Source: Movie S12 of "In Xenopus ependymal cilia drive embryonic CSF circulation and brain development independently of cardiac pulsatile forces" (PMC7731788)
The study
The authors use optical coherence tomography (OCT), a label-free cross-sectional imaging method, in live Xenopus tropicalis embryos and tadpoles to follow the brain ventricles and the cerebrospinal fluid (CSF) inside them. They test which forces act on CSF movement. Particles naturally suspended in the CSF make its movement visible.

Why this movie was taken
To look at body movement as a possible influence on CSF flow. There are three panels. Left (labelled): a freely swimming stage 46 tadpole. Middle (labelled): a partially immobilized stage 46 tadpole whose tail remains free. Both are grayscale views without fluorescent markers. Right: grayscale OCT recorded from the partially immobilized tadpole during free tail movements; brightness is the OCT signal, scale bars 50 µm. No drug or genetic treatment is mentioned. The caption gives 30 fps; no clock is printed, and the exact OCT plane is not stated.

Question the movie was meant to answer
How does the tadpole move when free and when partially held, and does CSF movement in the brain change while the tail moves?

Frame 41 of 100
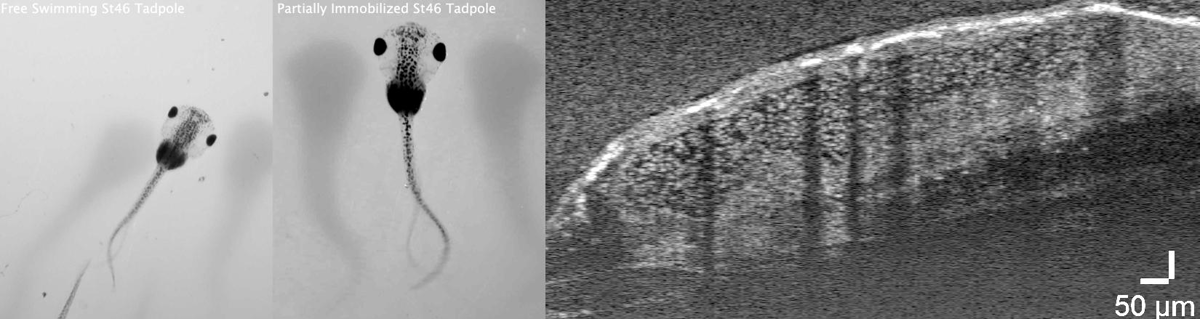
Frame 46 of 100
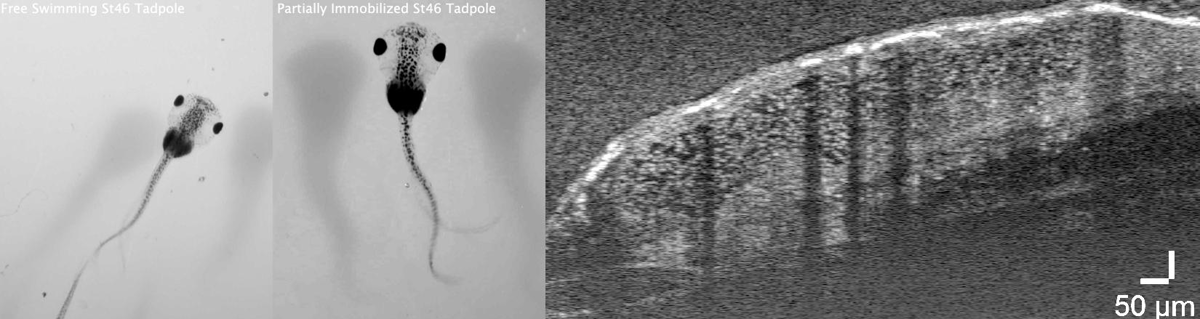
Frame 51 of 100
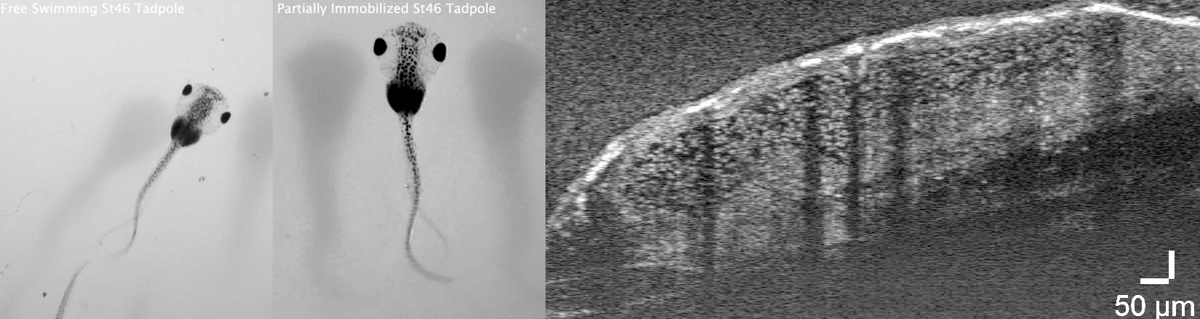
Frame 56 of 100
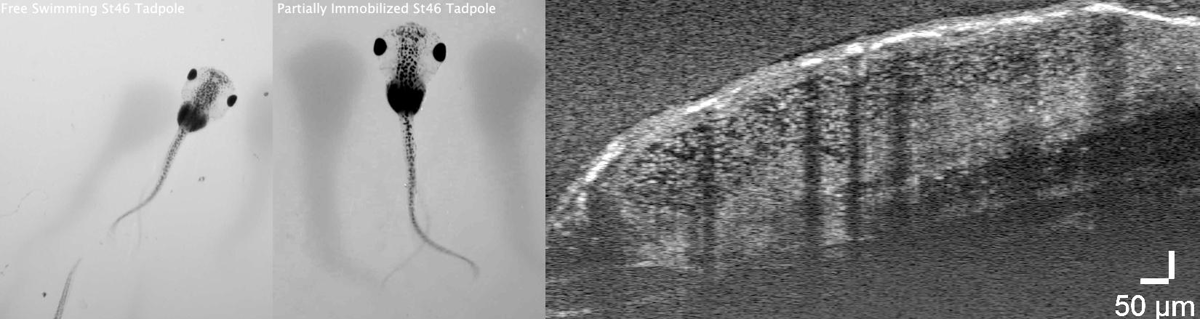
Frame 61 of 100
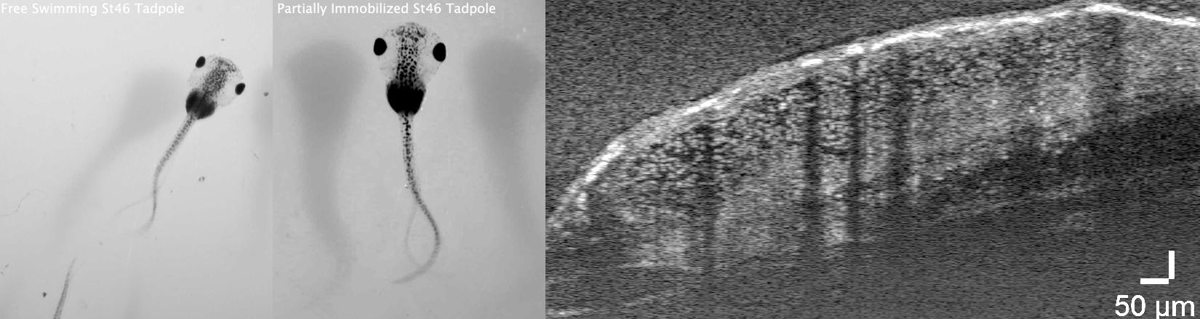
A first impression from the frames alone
The dorsal midbrain CSF stream stalls, slips slightly tailward, then surges rostrally while its ventral partner keeps running. Seen across frames: dorsal particles moving rostrally weaken by about frame 46, hover or slip tailward through about 51-56, recover by 61 and reach about 30 µm/s by 66. The ventral midbrain stream and hindbrain circulation continue, and skin and tissue stay in register. Inference: a steady two-stream vortex cannot lose only one limb without fluid leaving the plane or the vortex centre shifting, so the midbrain flow is probably three-dimensional and unsteady. The change lasts many tail strokes and begins and ends without a visible change in beating. Alternatives are heartbeat, a local pressure change, changing ciliary drive on the roof, or particles crossing the plane.

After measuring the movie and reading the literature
Tadpole brain fluid briefly reverses, then surges forward
In one tadpole held by the head, the brain fluid flowing forward under the midbrain roof stopped, slipped back for about a third of a second and then surged forward at two to three times its earlier speed, while the deeper backward stream kept running but sped up and slowed down in step.

Cilia keep two streams running through the tadpole midbrain: forward under the roof, backward along the floor. In this clip, once in one animal, that balance is disturbed. Tracking natural particles shows the roof stream at about +20 µm/s in frames 30-42, reversed to about -9 in frames 48-57, then surging to a mean of 52 and a peak of 66 near frame 64. Kymographs follow the same streaks slowing, turning back and running forward, so the movement is real. Skin and tissue move about ten times less, though in partial step with the fluid (r=0.52), and no frames repeat.

The first reader saw the event correctly but misread its partner. The floor stream keeps running, yet speeds up tailward (-57) as the roof stream reverses and slows (-36) as it surges (r=0.74, above every circular-shift control). An axial push added to a steady vortex would do this; fading roof cilia would not. The push is an inference. Only one plane was imaged, and a second floor patch follows weakly (r=0.36), so a three-dimensional shift remains possible.

A stage 49 recording (Movie S5) shows two further events, with reversal to -6 and -3 and surges to 93 and 97 µm/s, 131 frames apart; in both, the caudal stream is faster at the reversal than at the surge. The Movie S10 pre-injection panel is the same recording. The count is therefore three events in two recordings. Against a general rule: Movie S1 at stage 46 and the other S10 panels show no reversal, and whole-clip coupling of the two streams is weak in S5 (0.16 to 0.46 depending on mask) and slightly negative in S1 and S8. Movie S8 is too sparse to decide.

What pushes the fluid is untested. Muscle or ventilatory effort is my preferred guess because tissue moves with the stage 49 roof stream (r=0.70-0.76). My tail trace shows no relation, but it is aliased and the panels are not known to be synchronised.

The paper says it detected no change in circulation pattern during body movement and concludes that mixing is ciliary; the flow plots I viewed give clip medians, which hide transients. In zebrafish, twitches are known to cause transient axial CSF flow over the two-way ciliary stream. This is a new case of a known kind, mainly of interest because it qualifies a stated species difference. Fast volumes with pharynx, heart and tail recorded together would test it.

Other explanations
1. Out-of-plane motion or head wobble, about 10% as the sole cause. Against: the same streaks are followed through the kink and tissue moves about ten times less. For: tissue velocity correlates with the dorsal stream (0.52 here, 0.70-0.76 in S5/S10-pre).
2. Heartbeat, about 5-10%. Against: S5 events are 131 frames apart, slower than a heartbeat (established knowledge); median speed is unchanged after cardiac ablation. For: S8 cannot test it, and the dip there is larger before heart removal than after. Smaller ripples could be cardiac.
3. Change in roof ciliary drive, about 5-10%. Against: the ventral stream shifts in the same axial direction, whereas weaker cilia should slow both limbs, and reversal needs a push. For: no strong reversal in the cilia-inhibited panels, which however have slow flow throughout.
4. Three-dimensional, unsteady vortex or shifting centre, as the reader proposed, about 15-20%. Not excluded by one plane.
5. Single tail strokes: cannot tell. Tail trace aliased and glitchy, panels not known to be synchronised.
6. Noise or uneven frame timing: excluded.

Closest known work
Nearest opened: PMC6989091 (passages), zebrafish central canal: after body twitches (204 contractions, 22 embryos) CSF moves rapidly rostrally or caudally, then a slower counter-flow decays to the usual two-way cilia stream; it cites Olstad et al. for massive transient ventricular flow with contraction. Same: transient axial flow over a two-way ciliary stream. Differs: fish, spinal canal, fast-then-slow order, contractions recorded. Left as new: a brief reversal and surge in the Xenopus tadpole midbrain passage, in 2 recordings, in a paper that reports no change.
PMC6345627 (Olstad 2019; could not be opened; known through): body movement and heart drive exchange between zebrafish ventricles.
PMC3350447 (opened in passages): Xenopus laevis stage 47-49, dorsal rostral and ventral caudal aqueduct flow; no transient reversal in the passages read.
PMC12344991 (opened in passages): cilia vortices plus cardiac pulsation modelled; bodily movement neglected.
PMC9276781 (not opened, abstract): alligator CSF pressure waves with locomotion.
PMC3848805 (not opened): cilia and CSF flow in Xenopus.

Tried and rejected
First PIV run returned no output and was replaced. Tail tracing was aliased and glitchy; its null result (r=-0.04) is not a valid negative. S10-pre first looked independent; shown to be the S5 recording. S8 velocities unreliable, sparse particles. Vanadate panels have dorsal-ventral r=0.65 but no reversal, and at 20 min a tissue correlation of 0.60, so they prove nothing about passive sloshing. S11 was split into three rows instead of four; its row traces are discarded. Dorsal-ventral coupling was weak or negative in several other panels and is kept as evidence against a general rule.

